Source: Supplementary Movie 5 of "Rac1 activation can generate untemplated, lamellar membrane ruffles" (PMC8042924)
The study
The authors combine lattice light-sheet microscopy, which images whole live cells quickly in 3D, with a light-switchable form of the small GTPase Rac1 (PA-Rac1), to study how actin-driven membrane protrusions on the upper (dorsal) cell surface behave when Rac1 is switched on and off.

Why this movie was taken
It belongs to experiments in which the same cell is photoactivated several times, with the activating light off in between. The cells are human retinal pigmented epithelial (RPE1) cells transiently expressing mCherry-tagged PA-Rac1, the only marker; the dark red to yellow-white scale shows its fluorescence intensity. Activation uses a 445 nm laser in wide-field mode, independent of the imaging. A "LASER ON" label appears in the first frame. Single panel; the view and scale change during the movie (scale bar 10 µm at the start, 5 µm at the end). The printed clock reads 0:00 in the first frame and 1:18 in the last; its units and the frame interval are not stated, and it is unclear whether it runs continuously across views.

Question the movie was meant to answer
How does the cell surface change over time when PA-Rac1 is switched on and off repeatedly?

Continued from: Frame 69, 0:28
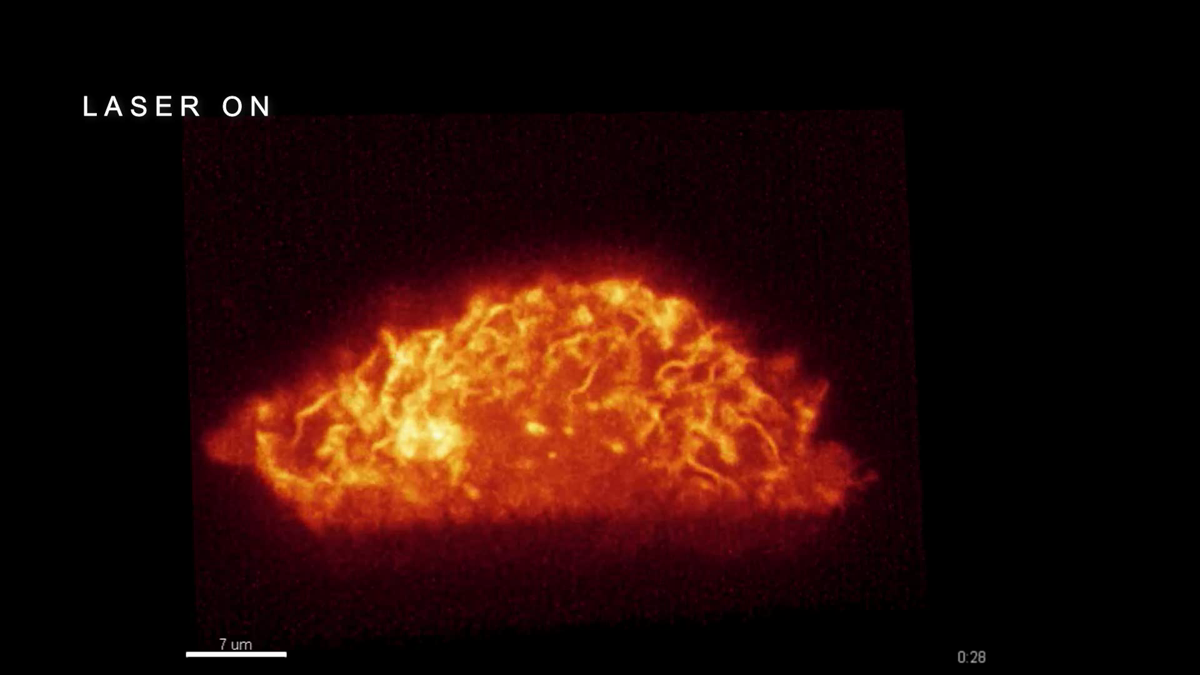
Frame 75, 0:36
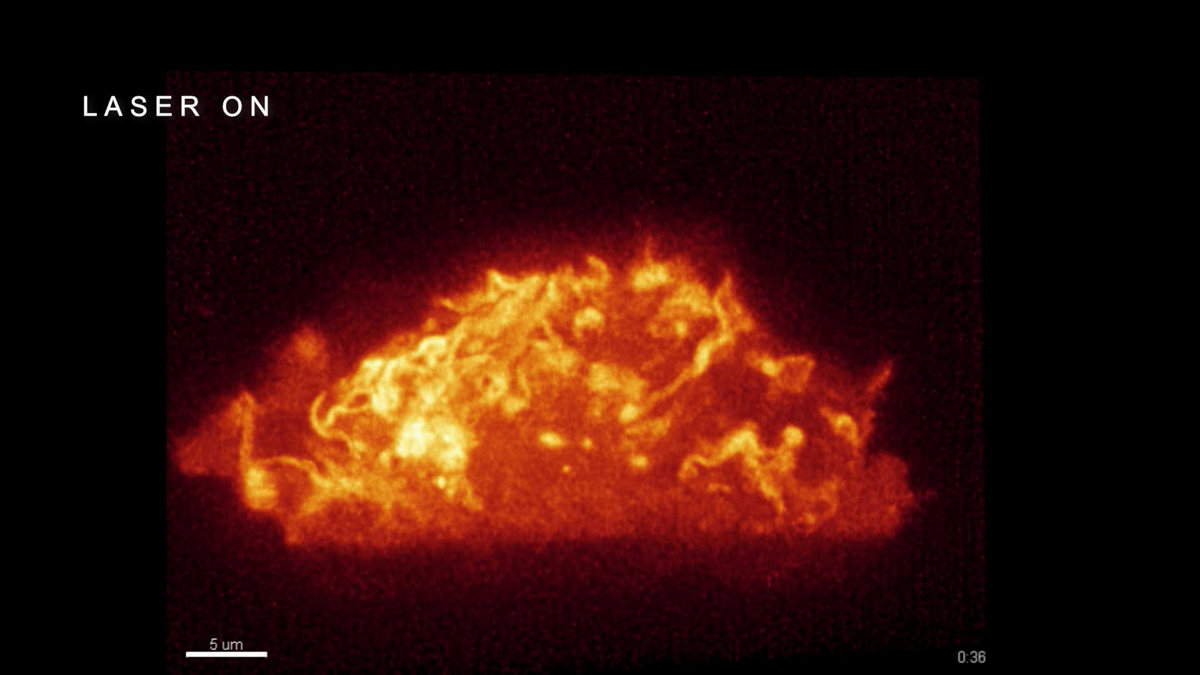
The cell consolidates its many ruffles into a few large ones, beginning while the light is on. On the side flank, the tangle of winding folds gives way by 0:29 to one continuous PA-Rac1-rich ridge, about 10 µm long, whose upper end projects beyond the cell's profile by 0:32. This supports upright membrane sheets rather than flat wrinkles. Below it, crowded folds condense into a branched cluster, then a winding ridge by 0:36, with smoother membrane opening around both.

So sustained Rac1 activation does not simply add ruffles. Neighbouring folds may fuse, or a few may keep growing by Arp2/3 branching while others collapse and release membrane and actin; the time steps are too coarse to tell. Cell width remains about 45 µm, and the internal spots hold.

By 0:36 the long ridge is thicker and rounded knots dot the surface. This view still labels the light on, but the first view places switch-off between 0:33 and 0:35, and this view's label already seemed early at switch-on. The knots may therefore be the first dark-phase collapse rather than clumping under light.

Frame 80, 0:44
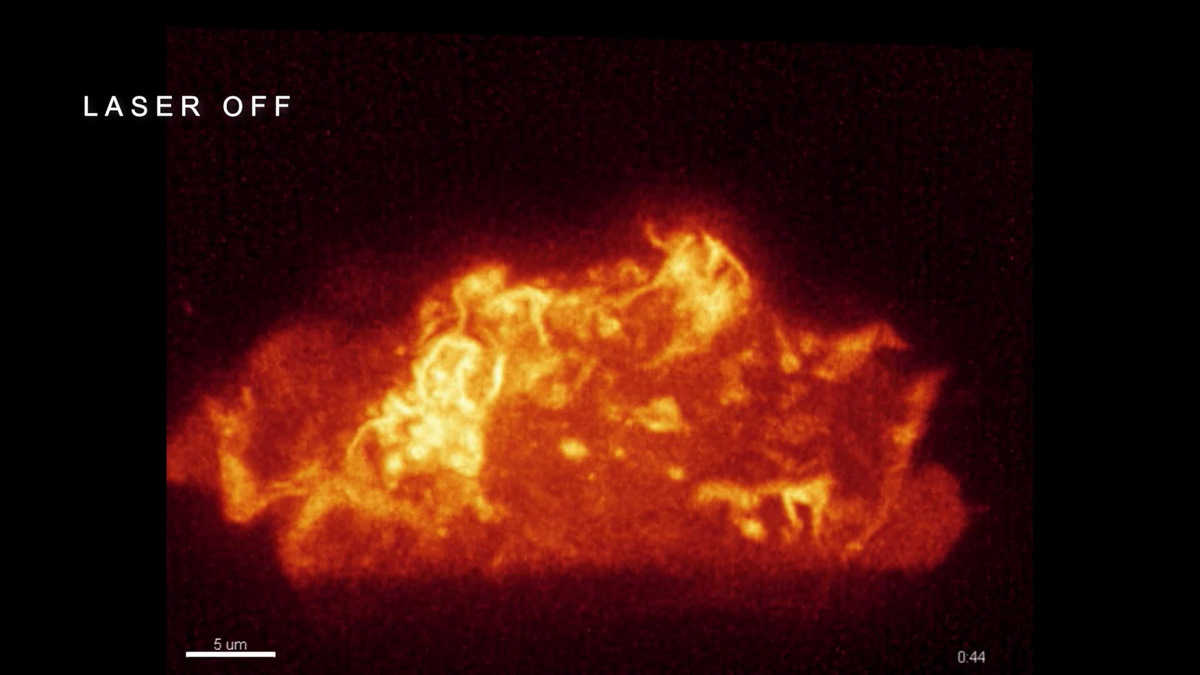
The cell dismantles its long dorsal ruffles in a quick burst, then changes more slowly. The side-flank ridge breaks up by 0:39; its lower part disappears while its upper end joins a PA-Rac1-rich clump of curled folds on the dome's crest by 0:41. The winding ridge below draws into a short bar with stubby branches, and smoother membrane opens between them. From 0:41 to 0:44 these clumps move little. Loss of Arp2/3 branching with continuing actin disassembly, perhaps helped by myosin contraction, could gather folds this way; crosslinked remnants would then persist.

The light is labelled on through 0:39 here, but the first view marks it off from 0:35, so this breakup is most simply the response to darkness rather than further coarsening under light.

A ring-shaped fold about 2 µm wide on the flank fills in by 0:44, through collapse or cup closure. In macrophages, PA-Rac1 cups close only after the light is removed and many collapse instead (PMC8203412); no separated vesicle shows uptake here. A larger loop caps the dense patch. A ridge now runs just inside the thin margin, which does not retract, so peripheral structure again outlasts dorsal ruffles.

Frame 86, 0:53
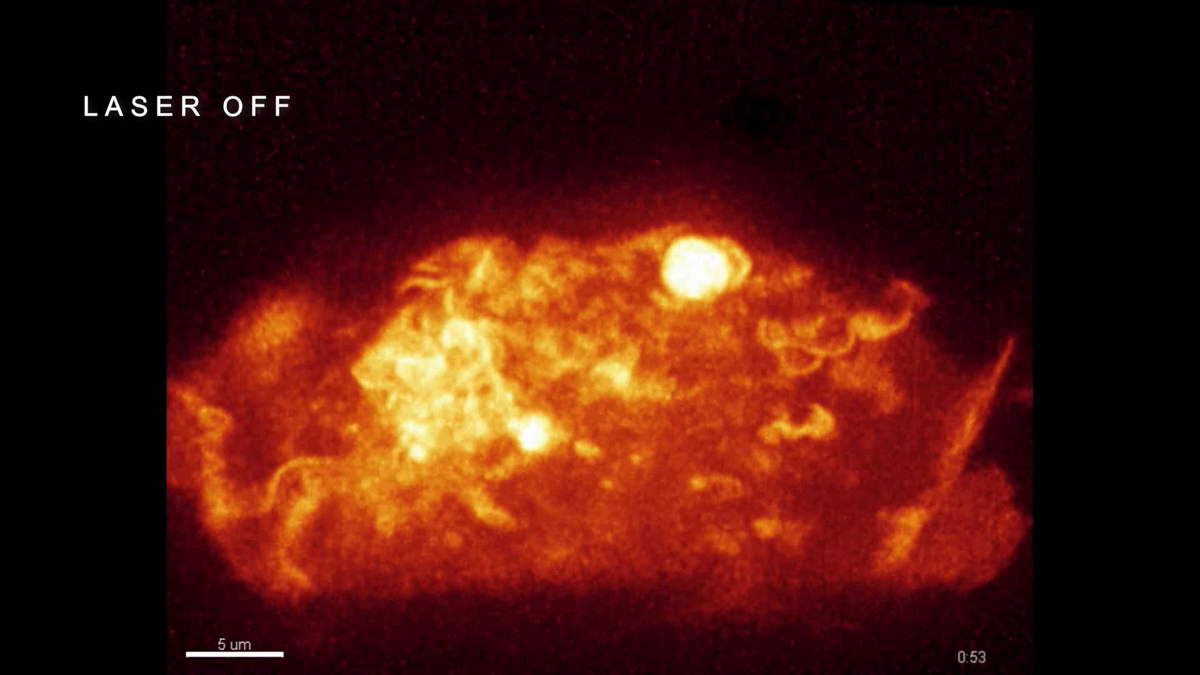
The cell packs one ruffle cluster into a compact body while the smaller folds around it keep turning over in the dark. The loose folds on the dome's crest gather by 0:45 into a stalked knob, smooth into a leaning oval with a dimmer base by 0:49–0:51, and by 0:53 form a smooth, PA-Rac1-rich sphere about 3 µm across with a thin fold beside it. This is probably the first view's oval; its origin in folds favours collapsed, stacked membrane over a bleb. With no dark lumen, it is not evidence of macropinocytosis. Crosslinked actin, perhaps with myosin, could hold it together as branching fades.

The lull before 0:44 was brief: the short branched bar on the flank thins by 0:46 and is gone by 0:48. Nearby, a slender arching fold rises, bends and shortens, and other curved folds appear, so endogenous Rac1 or residual PA-Rac1 probably still drives small ruffles. The dense patch loses its loop, loosens by 0:53 and gains a compact spot at its edge. The ridge inside the thin margin persists.

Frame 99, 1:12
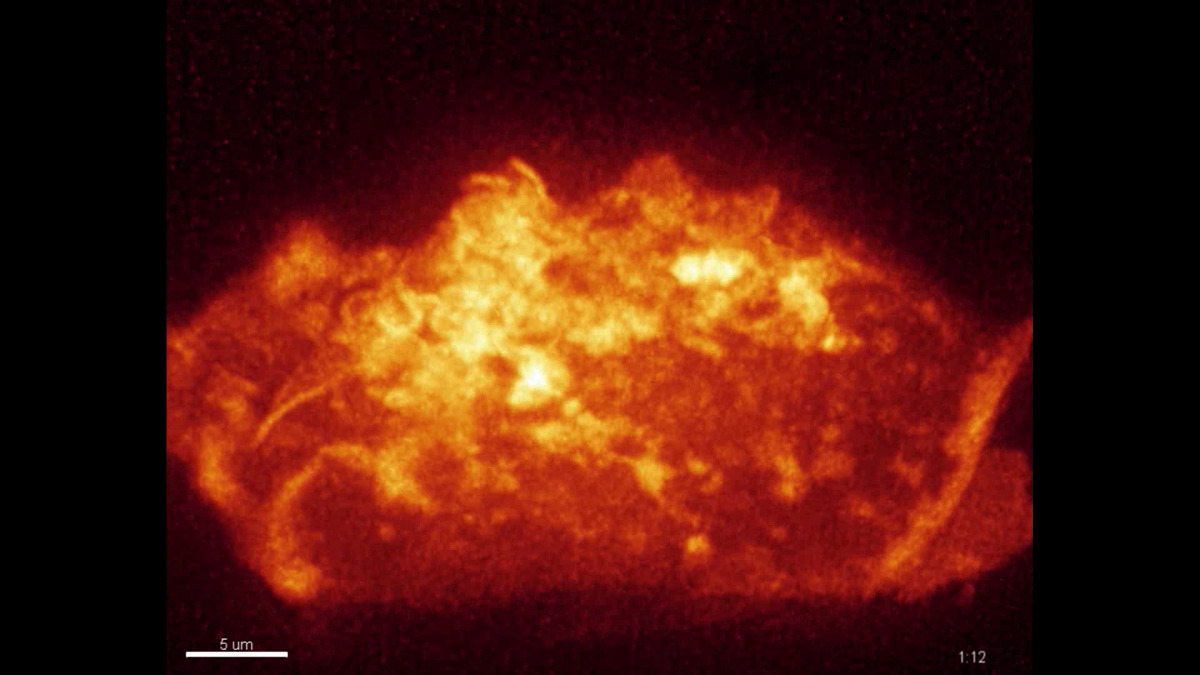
The cell unpacks its compact ruffle remnants into thin sheets rather than letting them fade in place. The sphere stays round to 0:57, but the thin flaps at its border change place from one time point to the next, lying over its top at 0:54 and on opposite sides by 0:59–1:02. Its outline breaks at 1:04–1:05 as a flap lengthens from it, and by 1:07 a short, flattened bar remains, with a broad arching fold reaching away toward the side flank. The shifting flaps could mean that the sheets grow and swing around the body as actin still polymerises in them, or that separate flaps come and go.

The dense patch tightens again until 1:02, so its loosening at 0:53 was temporary; it then opens into curled, PA-Rac1-rich loops at 1:05 and spreads into a diffuse mass by 1:12. Crosslinks or contraction holding the folds probably release, letting stacked membrane unfold. This favours folded membrane over a bleb or macropinosome, though small internalised fragments remain possible.

Thin, winding folds meanwhile extend and vanish within a few time points, so small-scale protrusion continues, probably through endogenous Rac1. The marginal ridge persists. The dome's taller profile partly reflects a shift in view. The "off" label disappears after 0:53, but the first view was still dark here.

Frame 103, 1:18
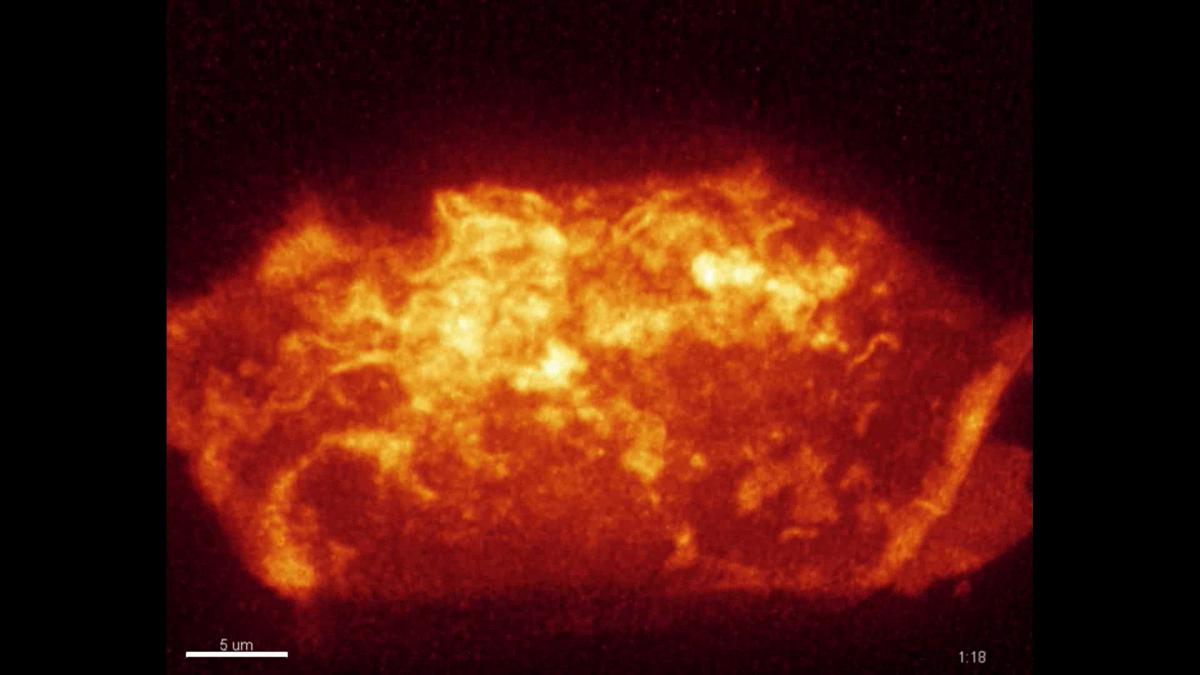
The cell stays in a low-relief, dark-phase state in which small folds keep turning over but no long ruffles return. Beside the dense remnants, a thin PA-Rac1-rich fold about 3 µm long becomes distinct by 1:15, then arches and hooks by 1:18. On the opposite side, a pair of short strands becomes a rounded flap by 1:15 and is lost by 1:18. Such brief, local folds fit endogenous Rac1 driving small patches of Arp2/3 branching, though residual PA-Rac1 activity is possible.

The peaks on the dome's crest subside mostly by 1:15, leaving a flatter outline with curled edges. The former sphere's bar, about 3.5 µm long, hardly changes and the dense patch stays spread, so unpacking has slowed and is incomplete, perhaps because crosslinked actin persists. The marginal ridge holds.

Together, both activation periods support reversible large-scale ruffling over a persistent light-independent background, although no unactivated control is shown.

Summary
PA-Rac1 is held inactive by a LOV domain. Blue light exposes Rac1, which is known to act through WAVE and Arp2/3 to build the branched actin that raises ruffles; in darkness the LOV domain refolds. The mCherry tag reports where PA-Rac1 and stacked membrane lie, not Rac1 activity.

The RPE1 cell begins under light with a dorsal surface crowded with short folds (0:00). After switch-off (0:08–0:10) it is left with scattered bumps. When light returns at 0:23, long ruffles rise by 0:25–0:28 and merge or coarsen into fewer, larger ridges by 0:29–0:33. After the second switch-off (0:33–0:35), the ridges break into clumps, one of which rounds into a compact body by about 0:51–0:53. The clumps unfold between about 1:00 and 1:12, leaving low relief by 1:18. The footprint barely changes. The closer view, from a restarted clock, shows the same cell and events again.

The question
Partly answered. The cell raises large dorsal ruffles in an activation period and dismantles them in darkness: compare 0:12–0:23 (short bumps), 0:25–0:33 (long ridges), 0:44–0:53 (clumps) and 1:14–1:18 (low relief). The rise is quick, whereas dismantling passes through compaction and slow unpacking. Small folds continue in the dark. In a companion movie (Movie 2) that starts dark, another cell keeps short spikes and bumps until the light comes on and returns to bumps after it goes off, which strengthens the link to light.

The evidence has limits. This recording starts under light, so only one full off–on–off sequence is visible. The second view's laser labels (on from 0:13, off from 0:41) disagree with the first view's; the first view's are more credible, because a one-time background rise and the ruffling burst both fall at 0:23. The clock's units are unstated but are probably minutes: a close-up (Movie 6), apparently of the same cell, divides the period into about 200 volumes, which would mean 0.4 s per whole-cell volume if the units were seconds but about 24 s if minutes, close to Movie 2's steps. No light-insensitive control is shown.

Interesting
Ruffles coarsen during activation: many folds become a few long ridges (0:25–0:33). Neighbours may fuse or compete for actin and membrane. I am fairly sure of the coarsening, not of its cause. Tracking individual ruffles with faster imaging and an actin marker, with and without partial Arp2/3 inhibition, would help separate these.

A ruffle cluster packs into a smooth sphere about 3 µm wide (0:45–0:53), then opens into thin flaps and a flattened bar (0:59–1:07). The close-up shows folded sheets packing into it and curled sheets leaving it, so collapsed membrane is well supported. Whether crosslinked actin or myosin holds it, and whether polymerisation drives the unfolding, is a guess; uptake is not excluded. In macrophages, PA-Rac1 cups close only after light is removed, and many collapse (PMC8203412). A membrane dye, fluid-phase dextran and myosin or Arp2/3 inhibition would test it.

A ridge at or just inside much of the margin is absent at 0:00, begins along the left and lower edges under light (about 0:27–0:33), crosses the thin flank in darkness by 0:41–0:47 and persists to 1:18. It could be a folded-back ruffle or a contractile actin arc that outlasts Rac1 activity. I am confident that it persists, but unsure what it is or whether light caused it. Actin and myosin labels, plus a light-insensitive PA-Rac1 control, would help.

